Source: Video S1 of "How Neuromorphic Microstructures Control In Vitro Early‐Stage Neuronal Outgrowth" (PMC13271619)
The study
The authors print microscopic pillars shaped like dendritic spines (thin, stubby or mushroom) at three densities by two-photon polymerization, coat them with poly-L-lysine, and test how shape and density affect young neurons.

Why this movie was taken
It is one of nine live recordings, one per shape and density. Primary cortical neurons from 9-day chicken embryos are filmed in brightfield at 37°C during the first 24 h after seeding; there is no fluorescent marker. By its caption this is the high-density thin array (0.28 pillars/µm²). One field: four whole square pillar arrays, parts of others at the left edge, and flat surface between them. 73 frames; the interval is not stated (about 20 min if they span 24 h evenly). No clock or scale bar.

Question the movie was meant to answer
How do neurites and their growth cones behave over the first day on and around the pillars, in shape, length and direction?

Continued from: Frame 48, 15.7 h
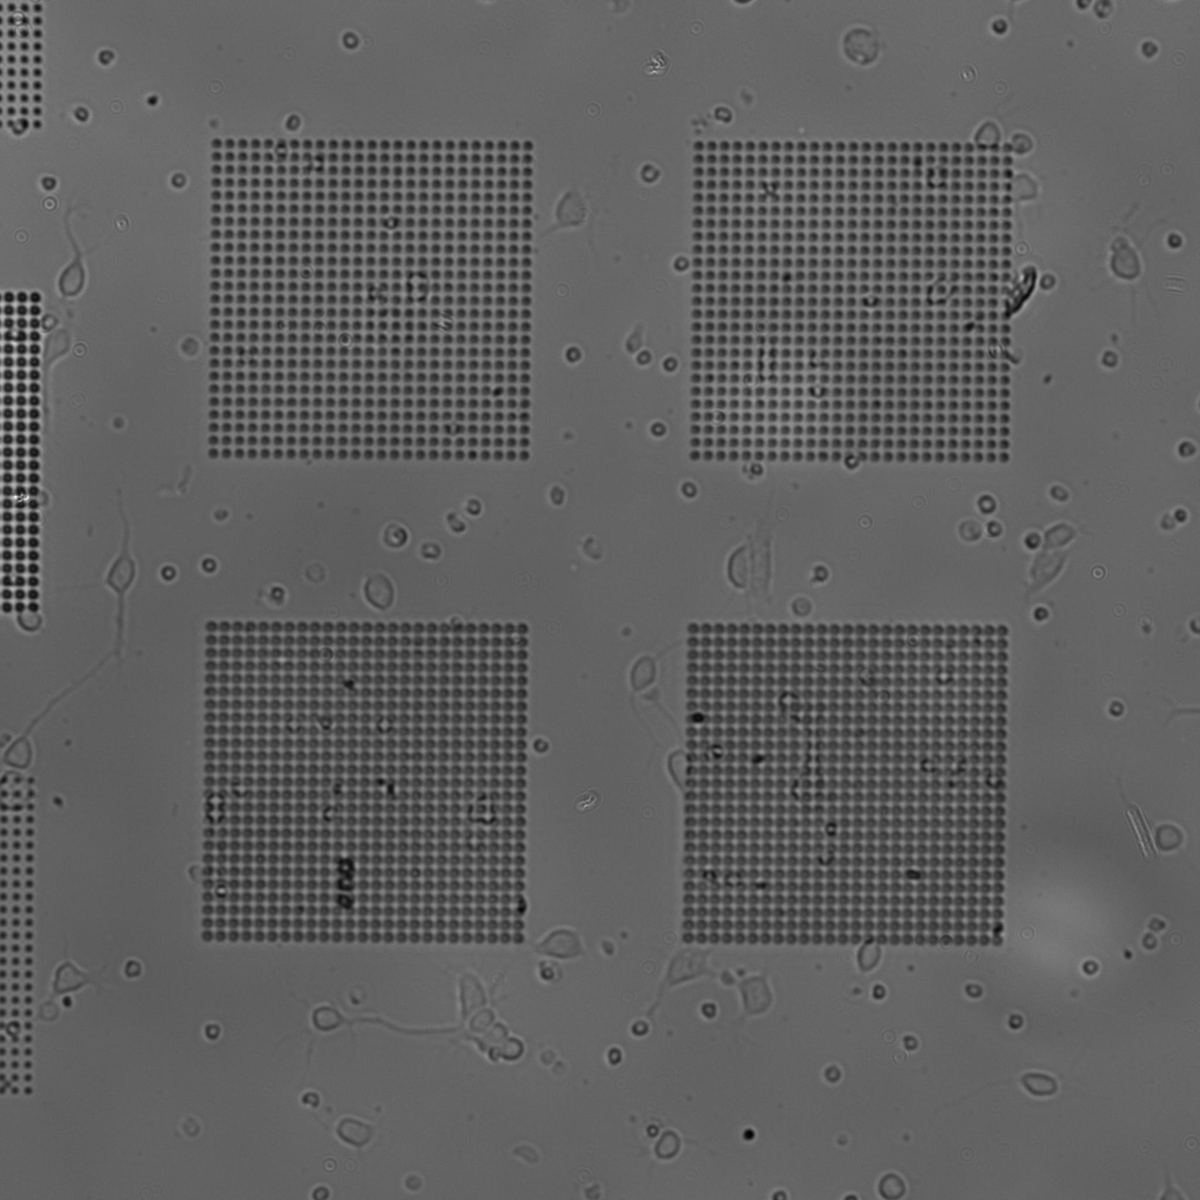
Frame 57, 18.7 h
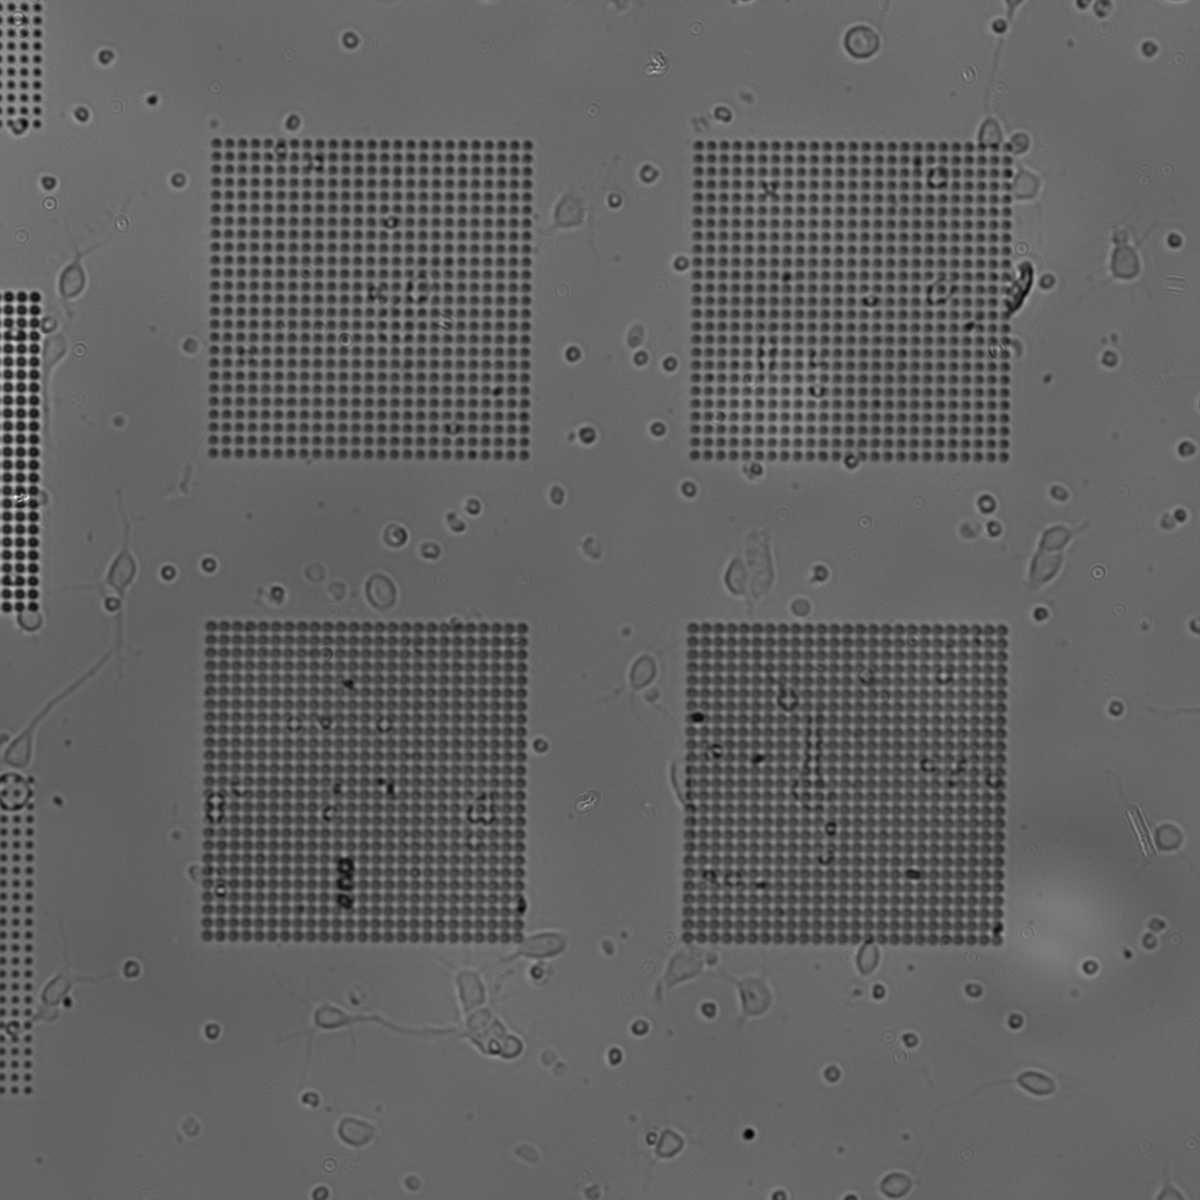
The neurons keep reallocating growth and tension, strengthening some long connections and withdrawing elsewhere. Below the lower left array, the corner neuron regains a thick link to the cluster at 16.0 to 17.0 h and elongates along the edge, but the link thins again by 18.7 h. At the upper right array's upper right corner, a neuron is joined by 17.3 h through a long, straight neurite to a cell at the top edge of the field, and its soma tapers into it, suggesting tension. On the left, the soma meeting the bipolar neuron becomes teardrop-shaped around a thicker shared neurite. Above the lower right array, the spindle loses its long upper process and broadens beside its partner, so its movement has stalled. The edge-lodged neuron narrows to a sliver with a process running down just inside the outer posts, which revives the idea that it squeezes in.

Inside the lower right array, the smaller soma rounds up from 16.0 h, lets go of the column-filling process by about 18 h, and sends a new oblique process to the array's top edge by 16.7 h. There it lines up with a process of the close pair outside. The larger soma keeps its thick process between columns.

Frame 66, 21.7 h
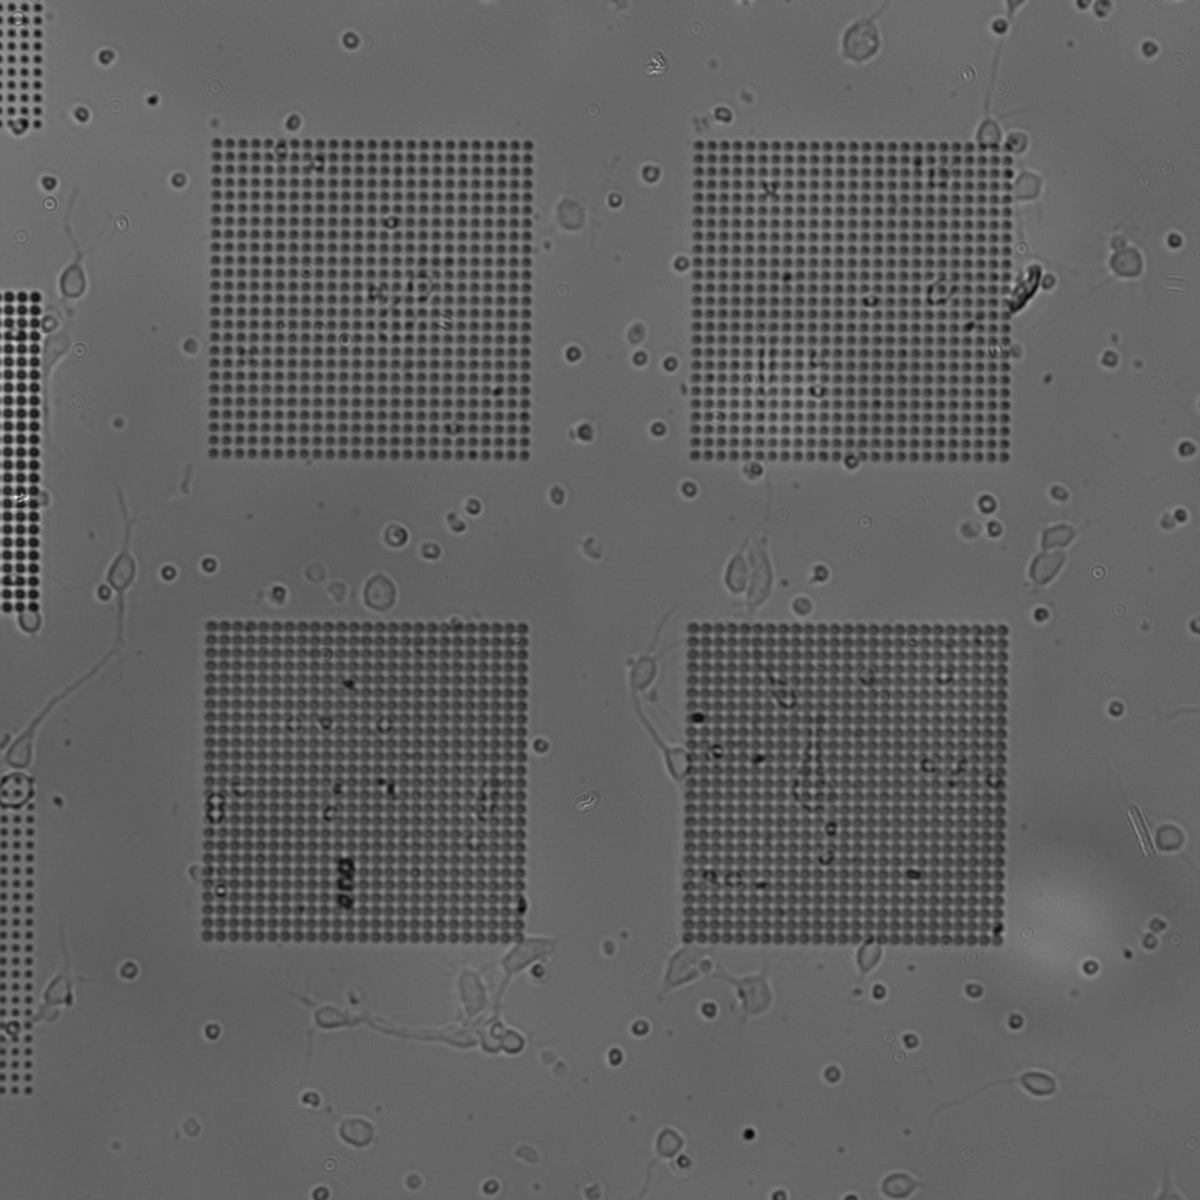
The neurons are consolidating a few links into thick neurites, and some drag their somata along them. The neuron at the lower right array's left edge comes back out of the boundary by 19.3 h. By 20.7 h its teardrop soma tapers into a thick, curved neurite shared with its neighbour, probably filled by microtubules and under tension. Below the lower left array, the corner neuron's link to the cluster thickens at about 19.7 h, and a cluster soma is drawn into the neurite of the neuron to its left.

The clearest new connection crosses a pillar boundary. In the close pair, the spindle's partner extends a thin process from its apex, past the spindle, towards the upper right array from about 19 h. Inside that array, the soma stretched along a column extends a process down the same column. By 20.3 h the two form one continuous line through the bottom row, which thickens to 21.7 h. They probably met near the edge, although which growth cone covered the gap is not resolved.

Inside the lower right array, the smaller soma becomes a teardrop drawn into its oblique process, as tension would do, while the larger one still tapers between columns.

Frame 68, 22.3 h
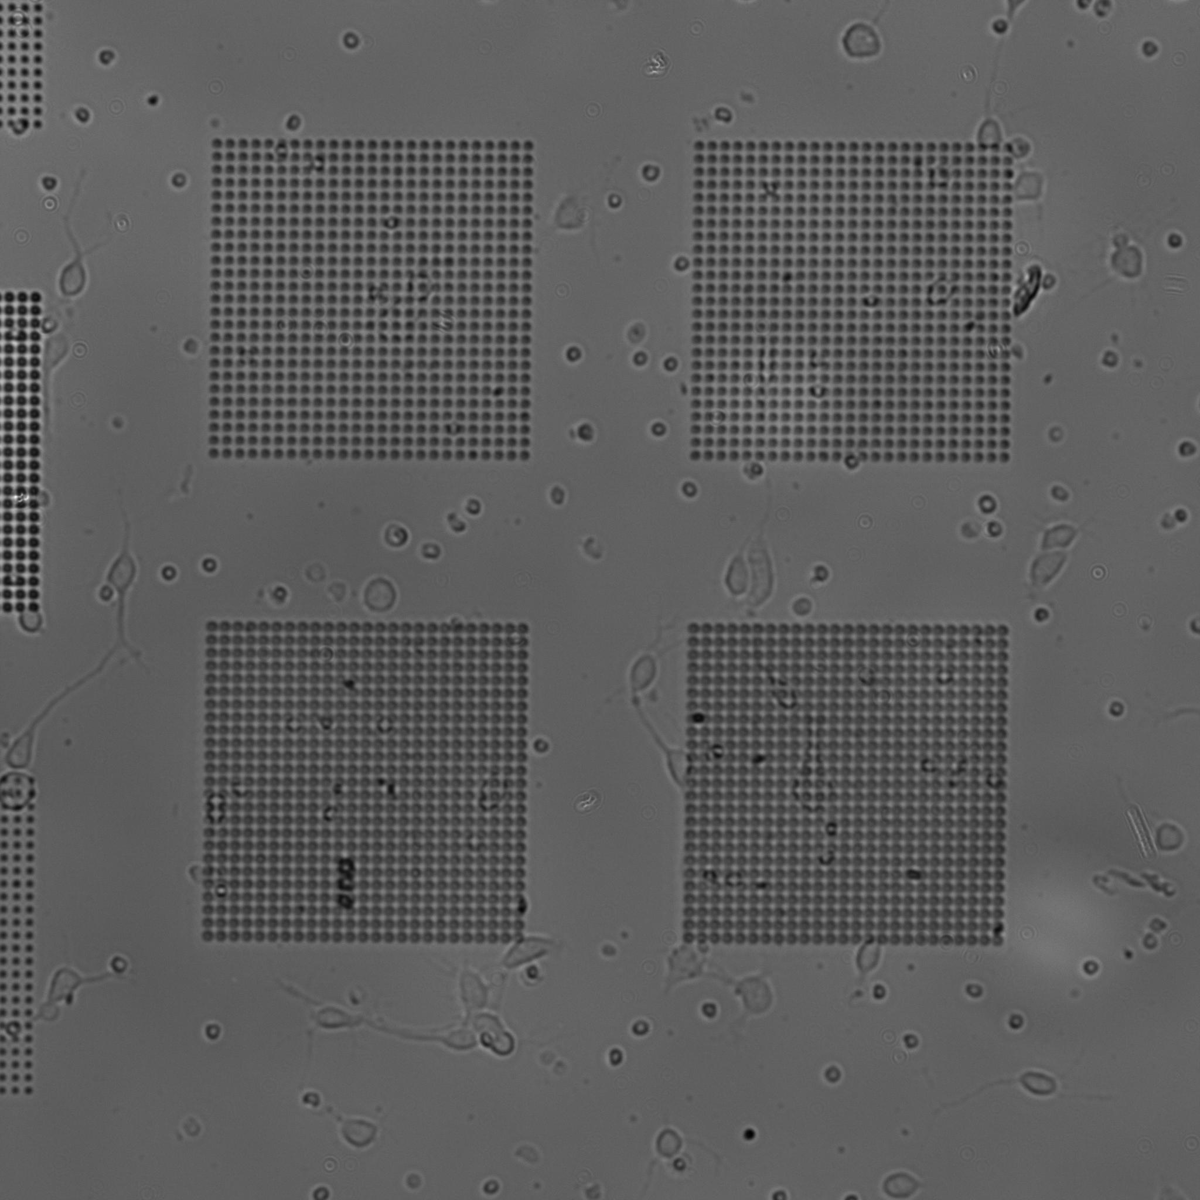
The neurons keep switching which neurites carry load. The one beside the lowest far-left array changes most: between 22.0 and 22.3 h its upward neurite fades, and it becomes a teardrop tapering into a thick sideways process. This ends on a small round body that the neurite had already reached hours earlier; the body shifts slightly towards the soma, as if a growth cone had gripped it and actomyosin were pulling.

Other links thin: the corner neuron's connection to the cluster below the lower left array becomes faint, so its thickening was not stable consolidation. At the lower right array's left edge, the teardrop soma narrows back into the boundary while its shared neurite slims but stays attached, so its movement there is back and forth.

The bipolar neuron's long neurite grows a fine side thread at its bend between 22.0 and 22.3 h, where its tip had earlier splayed, so this is probably a new branch.

Inside the lower left array, a soma among the posts has moved about one and a half posts since 20.7 h, so cells as well as neurites can travel there. In the other arrays, the column-following and oblique processes hold their paths.

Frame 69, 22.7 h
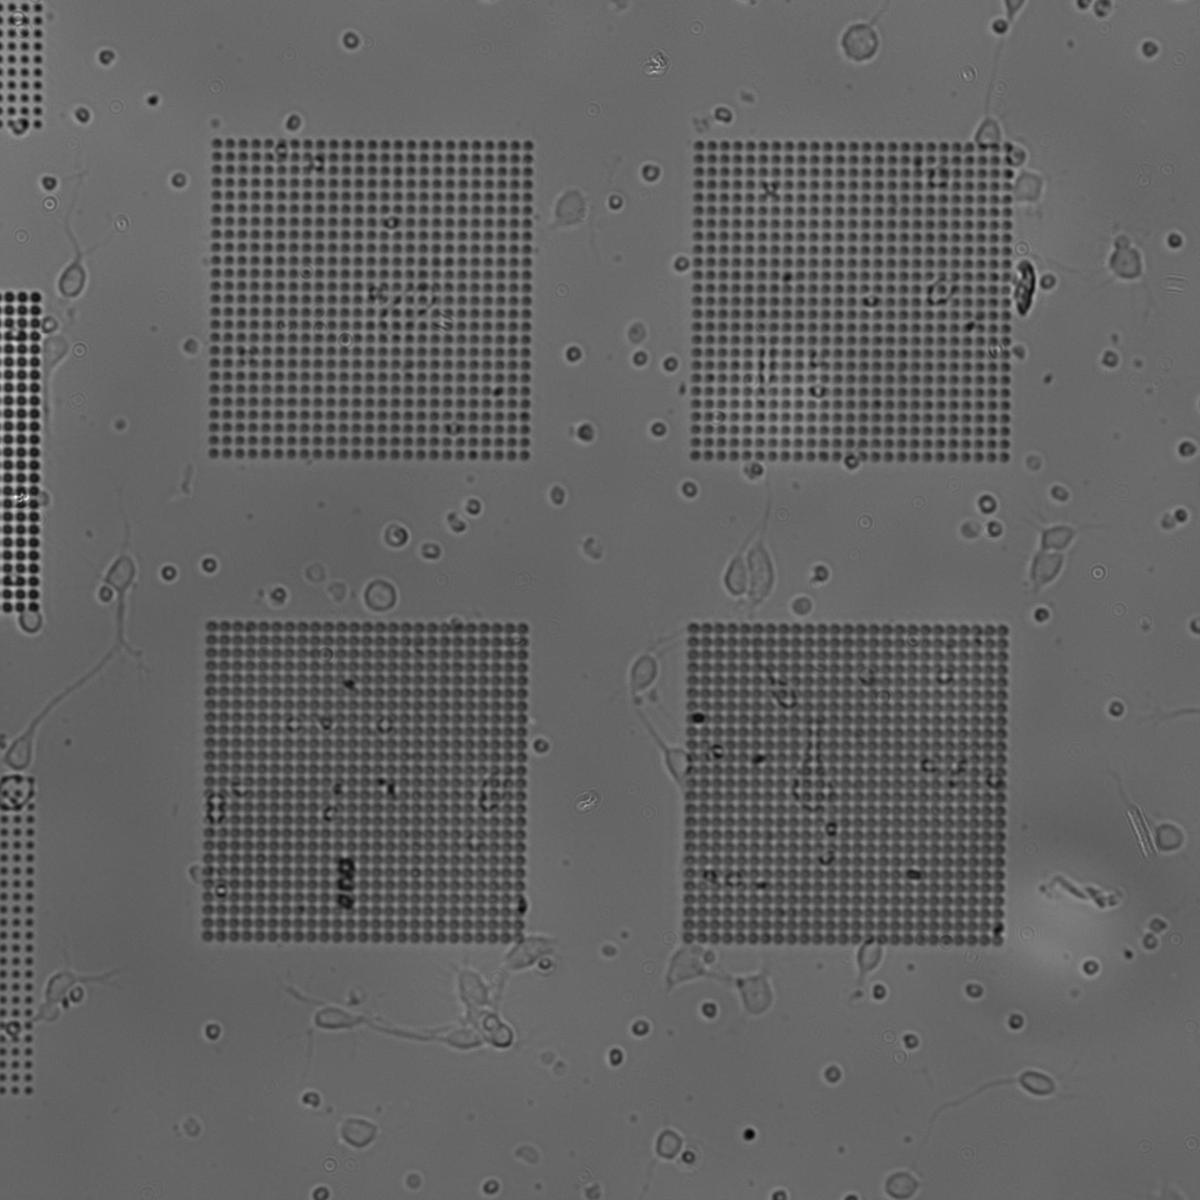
Individual neurons are redistributing growth among their processes. Beside the lowest far-left array, the small body at the neurite's tip at 22.3 h is gone, and a similar one now lies against the soma, while the tip splays into fine branches. If it is the same body, retrograde actin flow or a pull on the neurite may have carried it inward as the growth cone re-spread, though simple detachment and drift would look alike. The upward thread, still faint, has persisted.

The lower right neuron's long neurite, which had been bending towards the soma at the bottom edge since about 19.7 h, can now be traced to it. Its opposite neurite looks shorter, which fits growth on one side with retraction on the other, although focus may contribute.

Left of the lower right array, the upper neuron keeps its long-standing thread to the array's second row and now also reaches the corner post with a second, branched one, a plausible anchorage. Inside that array, the column-filling and oblique processes persist with little change.

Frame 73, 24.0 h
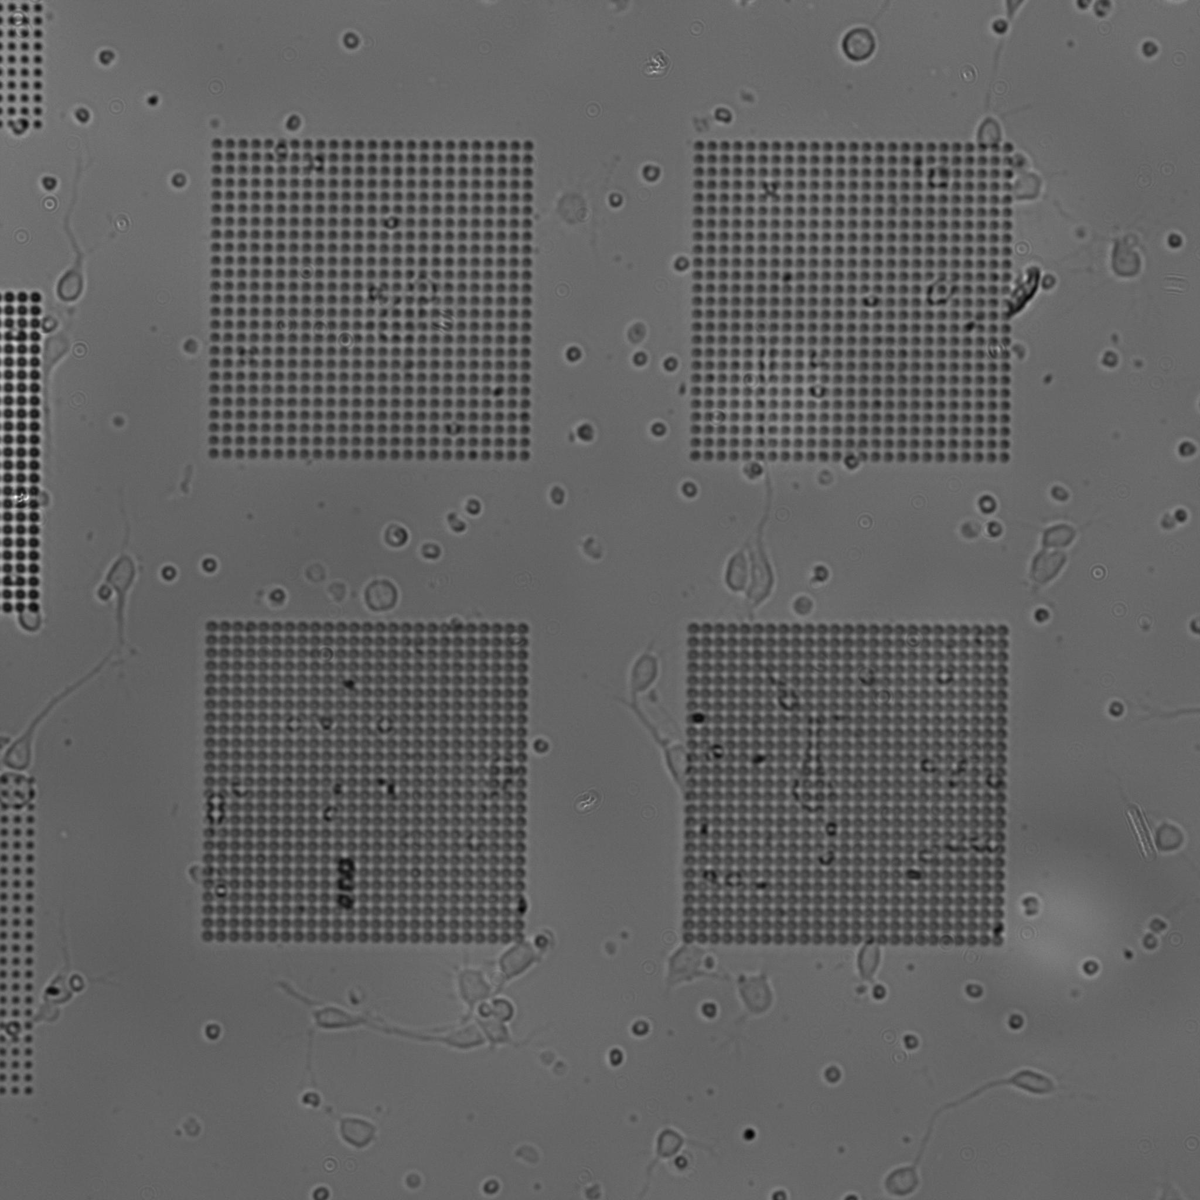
By the end of the first day, some neurons turn exploratory neurites into connections under tension while others let go. The lower right neuron's long neurite thickens and now firmly joins the soma at the bottom edge. Both cell bodies taper into it, probably through microtubule filling and actomyosin pull.

Left of the lower right array, the upper neuron's second thread withdraws from the corner post and the older one becomes faint, so that anchorage was reversible. Along its shared neurite, a small dark body moves from the root to the neighbour's soma between 23.0 and 24.0 h, perhaps a particle or membrane swelling carried along the shaft.

Above that array, the close pair's long process thickens and now also enters the spindle's upper end. It continues through the upper right array's bottom row into the column process of the lodged neuron, a strong candidate for a link across the pillar boundary. Inside the lower left array, the moving soma has gone about two and a half posts since 20.7 h and trails a thin tail.

The beaded row inside the lower right array is probably not outgrowth: a drifting fragment reached that edge at 23.0 h, just before the row appeared. Trapped debris can thus mimic neurites here. Behaviour towards pillars remains mixed.

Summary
Dissociated chick cortical neurons adhered to polylysine, extended neurites, and converted some into links that pulled on cell bodies. Actin-driven protrusion, microtubule filling and actomyosin tension probably underlie this, but none was labelled. At 0 h most somata were round, yet several already bore faint neurites. By 3.3–5.3 h, neurons on the lanes had several thin neurites and first contacts, and two somata lodged inside the lower right array were joined along a pillar column. From 6.7 to 12.7 h, linked somata tapered, shifted and drew together; one above the lower right array drew alongside its partner. By 13.3 h, a long path joined the bipolar neuron to the soma by the lowest far-left array, and it persisted to 24 h. Other links thinned, detached or re-formed, including those of the angular neuron below the lower left array. By 24 h, several neurons shared thick neurites, some across pillar boundaries, while others stayed round or short-processed. Outgrowth was selective and reversible.

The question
Largely, in description. On the lanes, neurites progressed from short threads (1.7–5.3 h) to long, sometimes branched shafts (13–24 h). Directions were mixed: some ended at pillars, others followed edges, ran away or reached neighbours. Among the pillars, neurites grew from the first hours. One followed a column gap from about 2 h and later filled it (14.0 h); others ran obliquely across posts (0.7 h onward; 16.7 h); a stretched soma forked at one end and sent a column-following process out through the bottom row to a neuron outside by 20.3 h. A lodged soma also moved about two and a half posts (20.7–24.0 h). So dense posts permit growth and sometimes align it. Growth-cone shape between posts and any preference for pillars stay unresolved with so few cells. In mouse hippocampal neurons at pillar borders, first sprouts did favour the pillar side [PMC3681759]. Pillar spacing is the finest of three seen in the study's recordings, although soma size makes 0.28/µm² doubtful.

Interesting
First, the process inside the lower right array grows up one column from about 2 h, widens to fill the gap by 14.0 h and loses its partner by about 18 h. I am fairly sure it is a neurite moulded by posts; whether its cytoskeleton or nucleus deforms is a guess. Membrane, tubulin and nuclear labels with confocal sections would show.

Second, the upper right array's lodged neuron and the close pair become joined through the bottom row at 20.3 h, and the link thickens to 24.0 h. The continuity is convincing, but which growth cone crossed the gap is not. Sparse membrane labels in two colours and faster imaging would tell.

Third, the pair near the lower right array's upper right corner separates, relaxes, then abuts (5.3–12.7 h), suggesting an elastic tether. I am fairly sure of the motion, less of the tension; cutting links by laser and measuring recoil, with and without blebbistatin, would test it.

